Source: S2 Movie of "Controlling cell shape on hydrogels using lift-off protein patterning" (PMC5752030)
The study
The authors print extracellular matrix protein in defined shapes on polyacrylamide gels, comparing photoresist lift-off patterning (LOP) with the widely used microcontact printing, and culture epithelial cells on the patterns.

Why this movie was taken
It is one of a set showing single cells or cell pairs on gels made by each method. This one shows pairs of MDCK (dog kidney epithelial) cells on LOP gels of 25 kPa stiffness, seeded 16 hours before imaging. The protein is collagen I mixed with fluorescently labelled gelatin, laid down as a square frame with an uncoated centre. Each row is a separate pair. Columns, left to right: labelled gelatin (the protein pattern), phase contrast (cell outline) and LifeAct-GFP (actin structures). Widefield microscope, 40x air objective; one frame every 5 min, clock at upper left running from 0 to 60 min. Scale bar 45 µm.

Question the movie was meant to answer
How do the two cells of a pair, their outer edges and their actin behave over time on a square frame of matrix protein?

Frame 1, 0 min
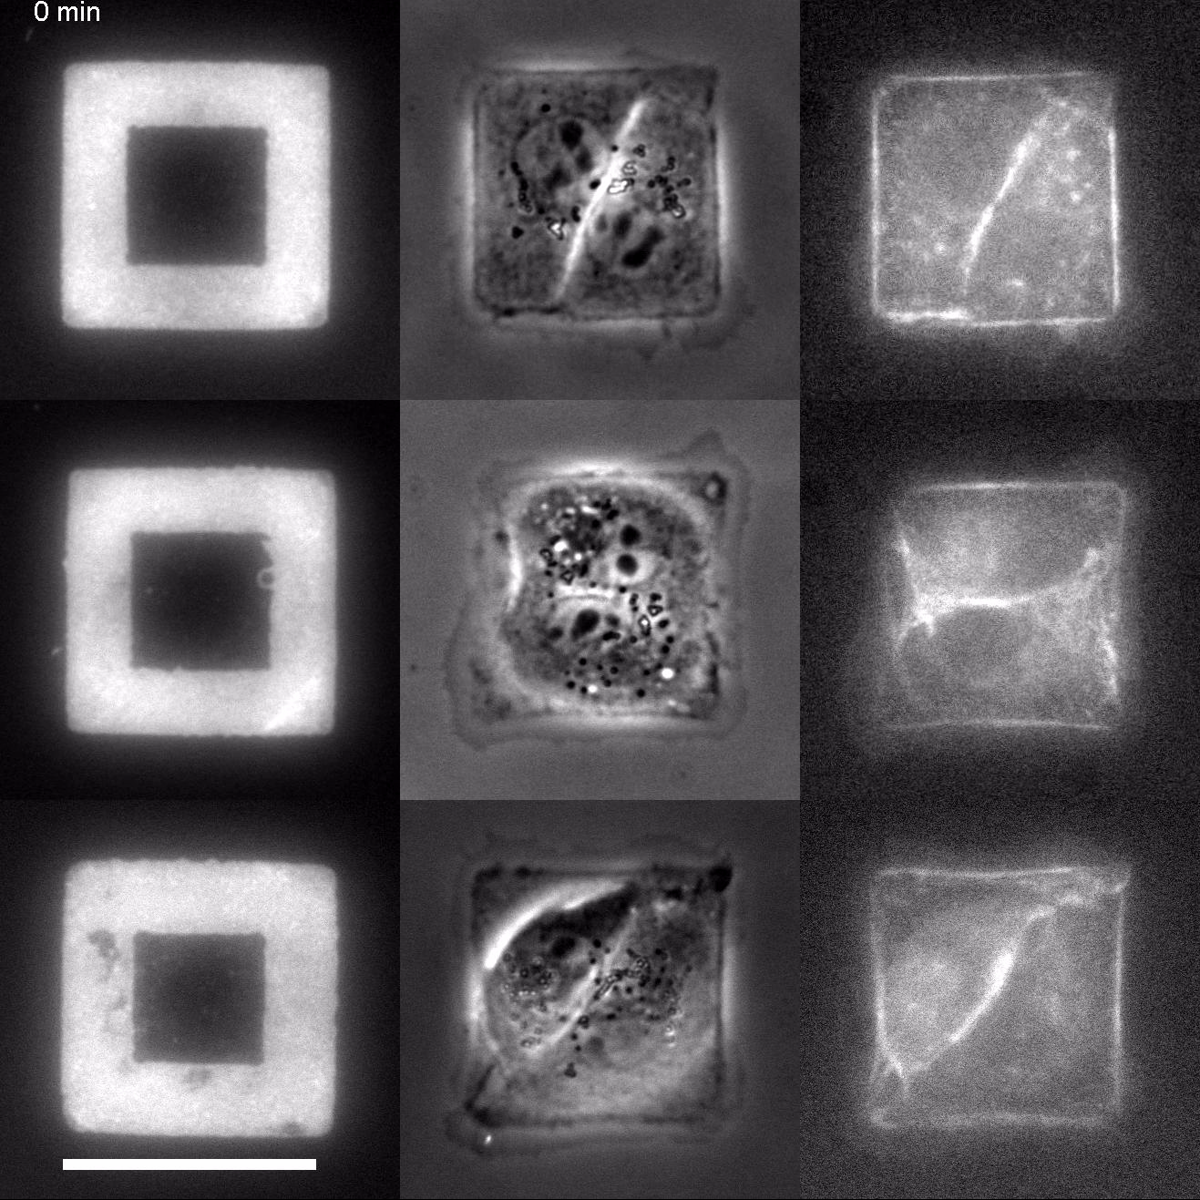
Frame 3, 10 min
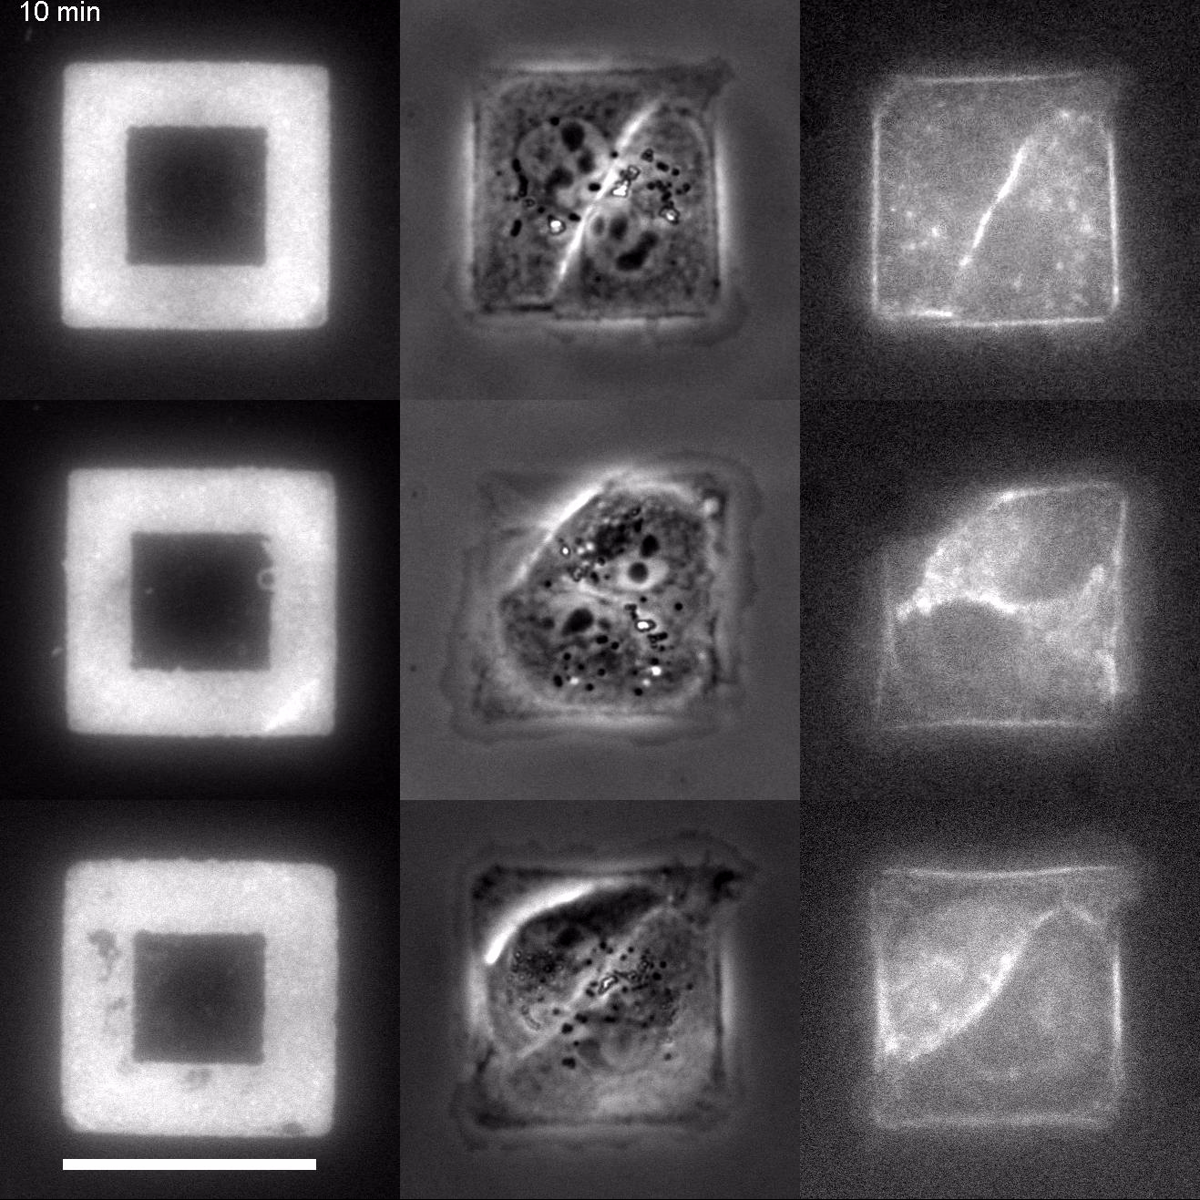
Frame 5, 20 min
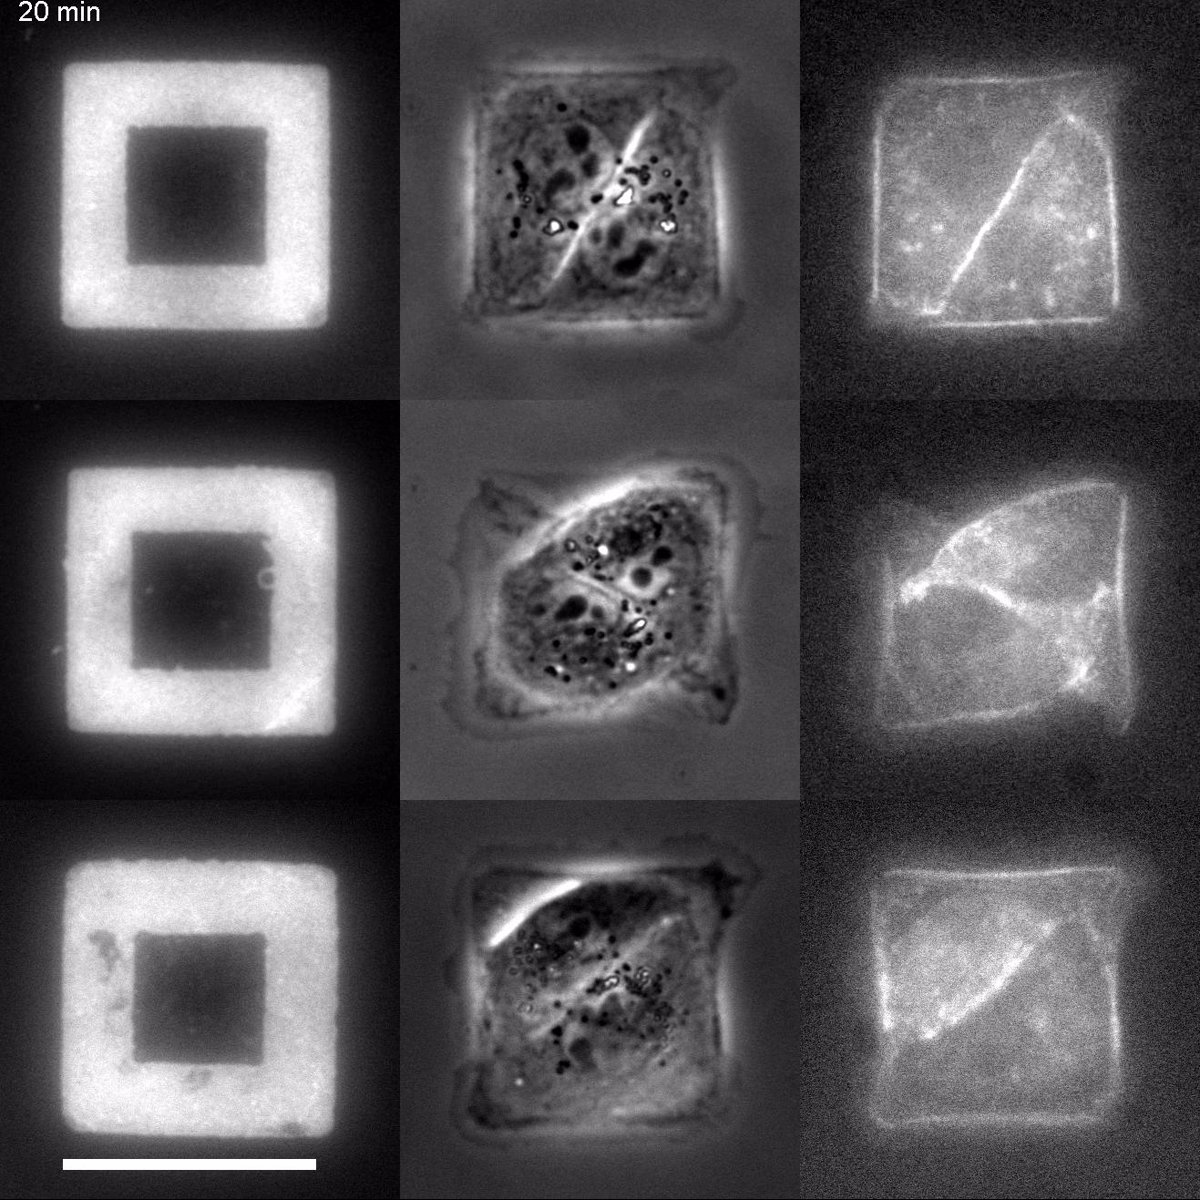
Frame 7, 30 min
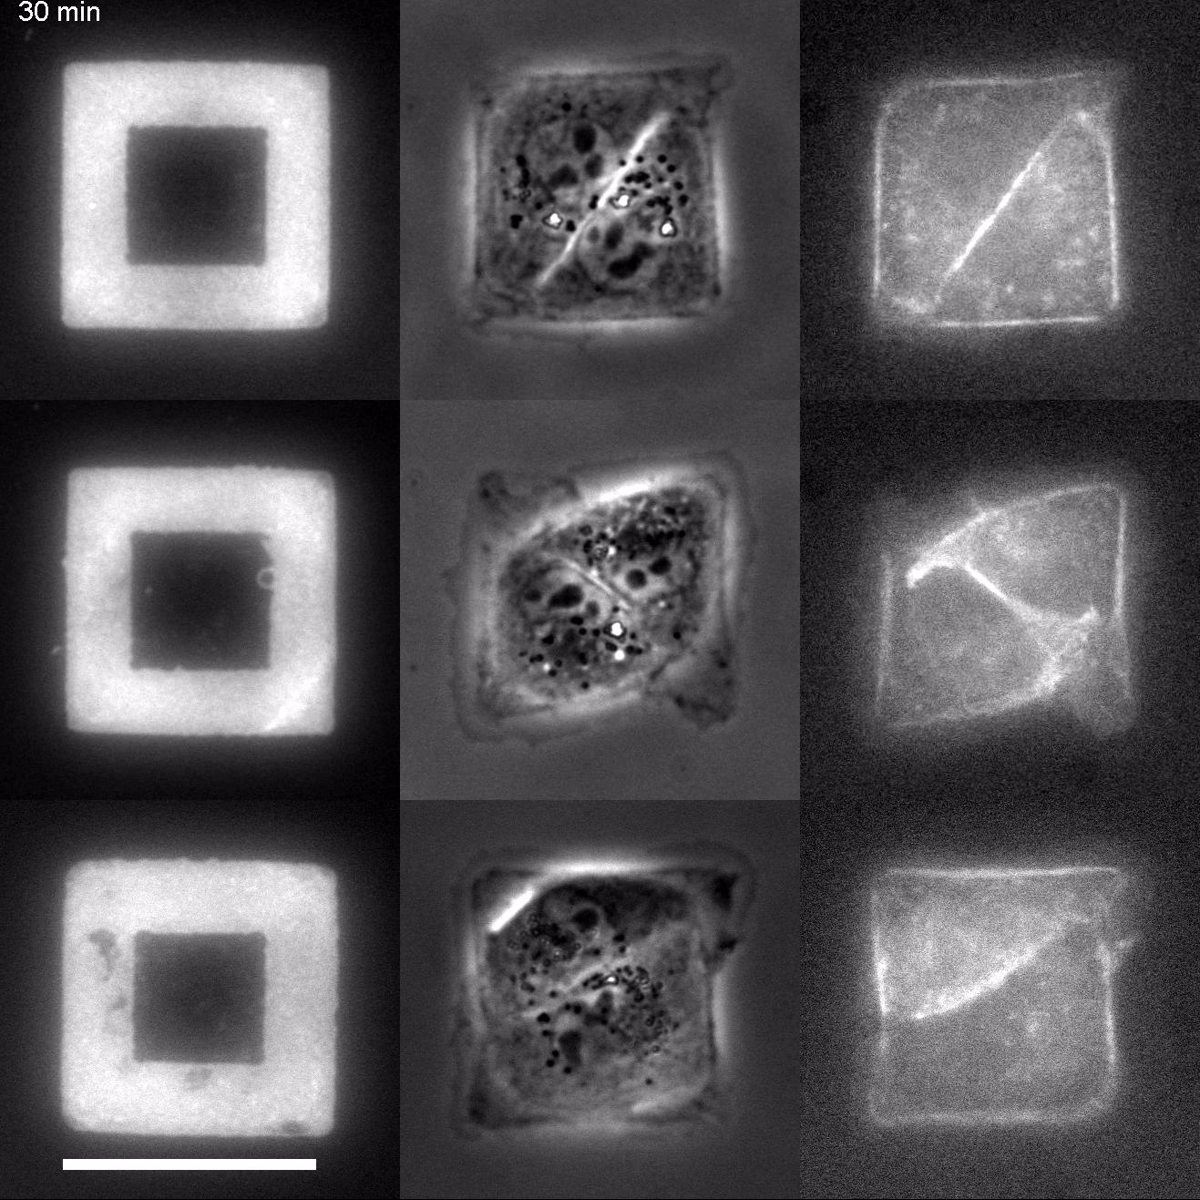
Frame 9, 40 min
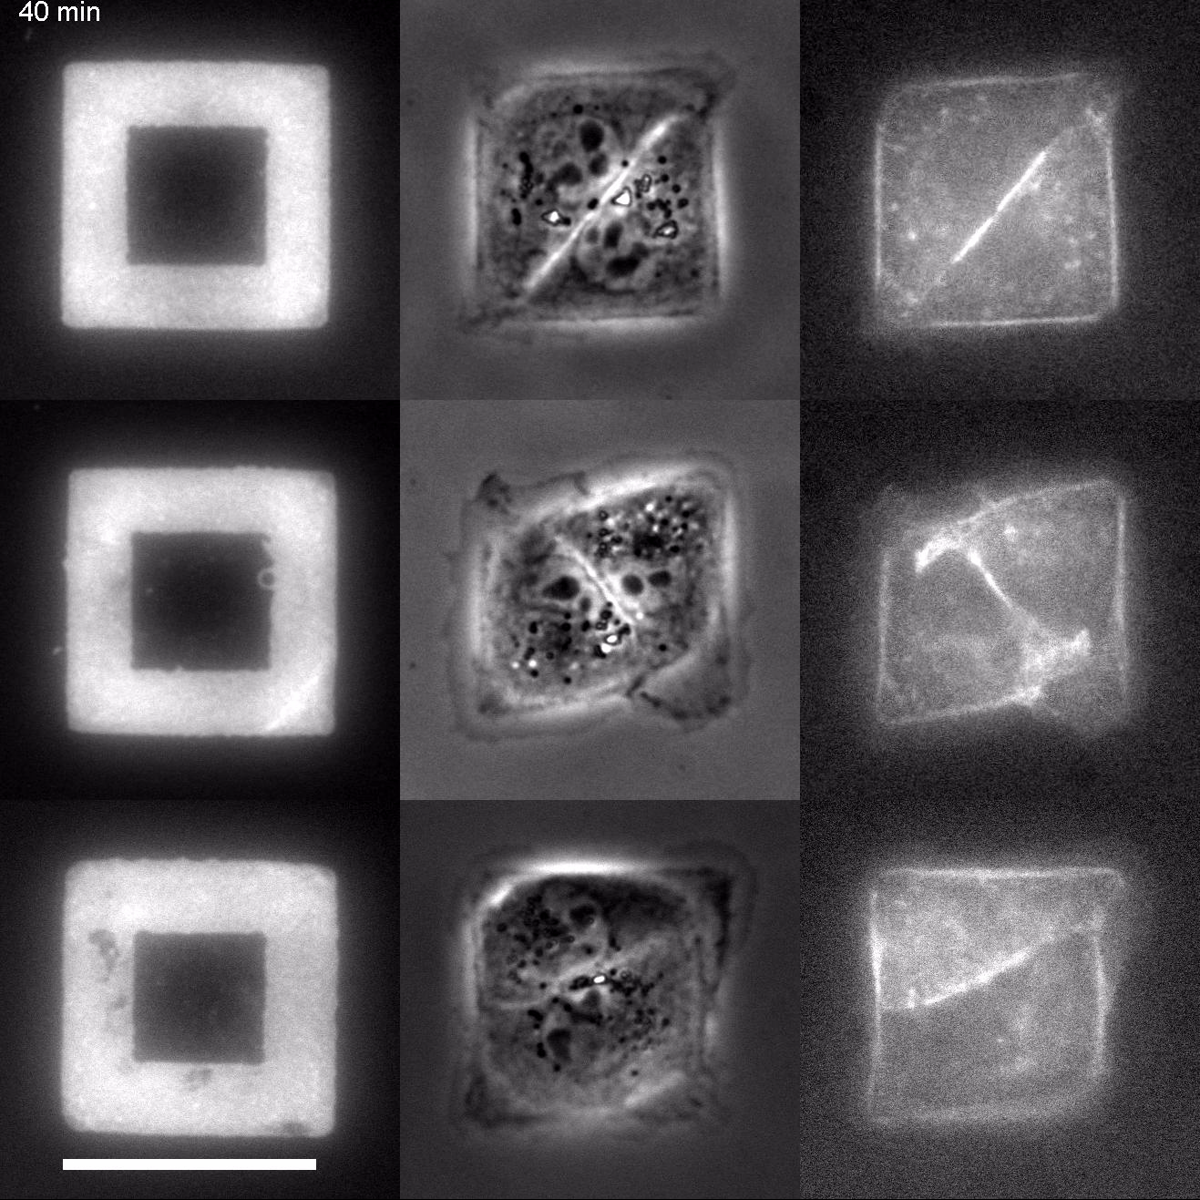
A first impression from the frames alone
Edges give way at the corner ahead of an advancing contact foot. Seen: with clockwise turning, the middle pair's two feet head toward exactly the two corners that retract, at about 10 and 20 min. The bottom pair's lower cell withdraws from the corner ahead of its right-hand foot between about 35 and 45 min. In the top pair, edge actin rounds across the corner ahead of its lower-left foot, although membrane stays there. The corner is vacated before the foot arrives. Inference: this is an ordered handover, in which the cell in front releases its trailing adhesion and its partner follows. The notes describe the handover for the middle pair but not a rule covering all three pairs.

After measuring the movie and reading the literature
Rotating cell pairs often shed corners ahead
In four of five scorable pairs of kidney cells circling on a square of matrix, at least one corner ahead of the turning cell-cell contact was given up during the movie (5 of 10 such corners, against 1 of 10 behind), which is largely what circling on a square requires and is not a rule for every corner.

First, what was not tested: ahead and behind were scored by eye, not blind, in few pairs; no non-turning pair, adhesion marker or second membrane colour is available. Cause is therefore open.

Two MDCK cells sharing a square frame circle each other. The first reader proposed an ordered handover: the cell in front releases the corner that the end of the contact is approaching, and its partner follows.

The withdrawals are real in two of three pairs. In the middle pair the upper-left actin edge recedes from 8.7 to 15.7 µm within 10 min and the lower-right edge detaches near 20 min, both ahead of clockwise feet. In the bottom pair the lower-right corner withdraws from 4.6 to 10.9 µm by 45 min, leaving retraction fibres. Phase shows the same; the pattern does not drift.

The three-pair rule fails. In the bottom pair the other ahead corner fills instead of emptying. The top pair's contact is diagonal, so each free corner is ahead of one foot and behind the other; both recede modestly, including one the reader missed, while LifeAct dims.

The printed doublets in S4 include counterclockwise turning. Over five informative pairs, with one cut of 3 µm, 5 of 10 ahead corners were lost, in 4 of 5 pairs; two more were already empty at the start and refilled; three held, filled or changed too little. One of 10 behind corners was lost, and it was the largest loss of all, though it later came to lie ahead. The middle pair's upper right, behind at first, also recedes 2.5 µm late. In single cells, four of six lose corners with no contact present. So a bias is seen, but small and unblinded, and a foot is not needed for a corner to fail.

The bias is largely what turning demands: a contact cannot pass a corner its owner holds. Timing could say more, and it varies. Release precedes the partner's ruffles at the middle upper left; the partner protrudes before release at the middle lower right; at the bottom lower right nobody follows within the movie. 'Vacated before the foot arrives' holds for these three; 'the partner follows' does not always.

The paper reports rotation on both substrates but no corner order in the passages read, and its Fig 4B shows the untestable top pair. Yin-Yang rotation of pairs on squares is established and modelled in the nearest paper opened; followers protruding beneath the cell in front are known in MDCK sheets. What remains is a modest new case of known behaviour.

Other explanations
1. Pure geometric necessity (overlaps with the best explanation). For: a contact cannot pass a corner its owner still holds, so pairs that turn must lose corners ahead. Against it being all: losses can come tens of minutes early and go unfilled. About 0.6 that it accounts for the whole positional bias.

2. Spontaneous corner loss independent of the contact. For: 4 of 6 single cells lose corners (S1 row 1 UR 9.8->22 µm and row 2 all corners; S3 rows 2 and 3); the largest doublet loss, S4 row 3 LR, was behind at onset; 5 of 10 against 1 of 10 is a small, dependent, unblinded sample. Against: the direction of the bias. About 0.25 as sole cause.

3. Release drives rotation. For: middle UL and bottom LR empty first. Against: middle LR; S2 top and S4 row 1 turn 20 and 41 deg with little or no clear ahead-corner loss. About 0.15.

4. Partner pushes or undercuts the owner. For: middle LR. Against: bottom LR, with no partner membrane there. About 0.2.

5. Bleaching or threshold artefact. Possible for part of the top pair; not for middle UL/LR or bottom LR, where phase shows the same withdrawal. About 0.05.

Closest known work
Nearest: PMC4824460 (opened), cellular Potts study. It states that cell pairs on square or circular micropatterns take a Yin-Yang shape and rotate persistently in the direction of the blunt sides; the model forbids protrusion into the partner. Same: two cells turning on a square, each with a front and rear. Left as new: only the count of corner losses relative to the contact's direction and the variable order of release and protrusion; not found in the passages read.

PMC8784505 (opened): cryptic lamellipodia beneath the cell in front in MDCK sheets. Same: follower protrudes at the leader's rear. Differs: sheets, no corners.

PMC7213982 (opened): contact following locomotion in Dictyostelium. Same: tail-following. Differs: organism, unconfined.

PMC9943890 (opened): rotation of T84 colonies; matched passages have no pairs or corners.

Abstract only: PMC10259515 (hair-cell pair rotation), PMC5161303 (contact inhibition model on lines). Classical square-island pair papers cited by these were not found by the search and not checked.

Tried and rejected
Front at 0.75 of interior intensity: jumps to interior structures in dim corners, replaced by 0.6 and 0.35 plus occupancy. A rule for all three S2 pairs: rejected (top not testable, bottom UL fills). My own first tally counted S4 row 2 UR as a loss and S4 row 3 LR as not clear; one cut for all corners removes the first and admits the second, so the count fell from 6 against 0 to 5 against 1. No significance claimed. Drift and repeated frames: rejected. The measure finds visible cases (S1 row 1 UR, S2 middle UL) and stays nearly flat in a stable cell (S1 row 3).

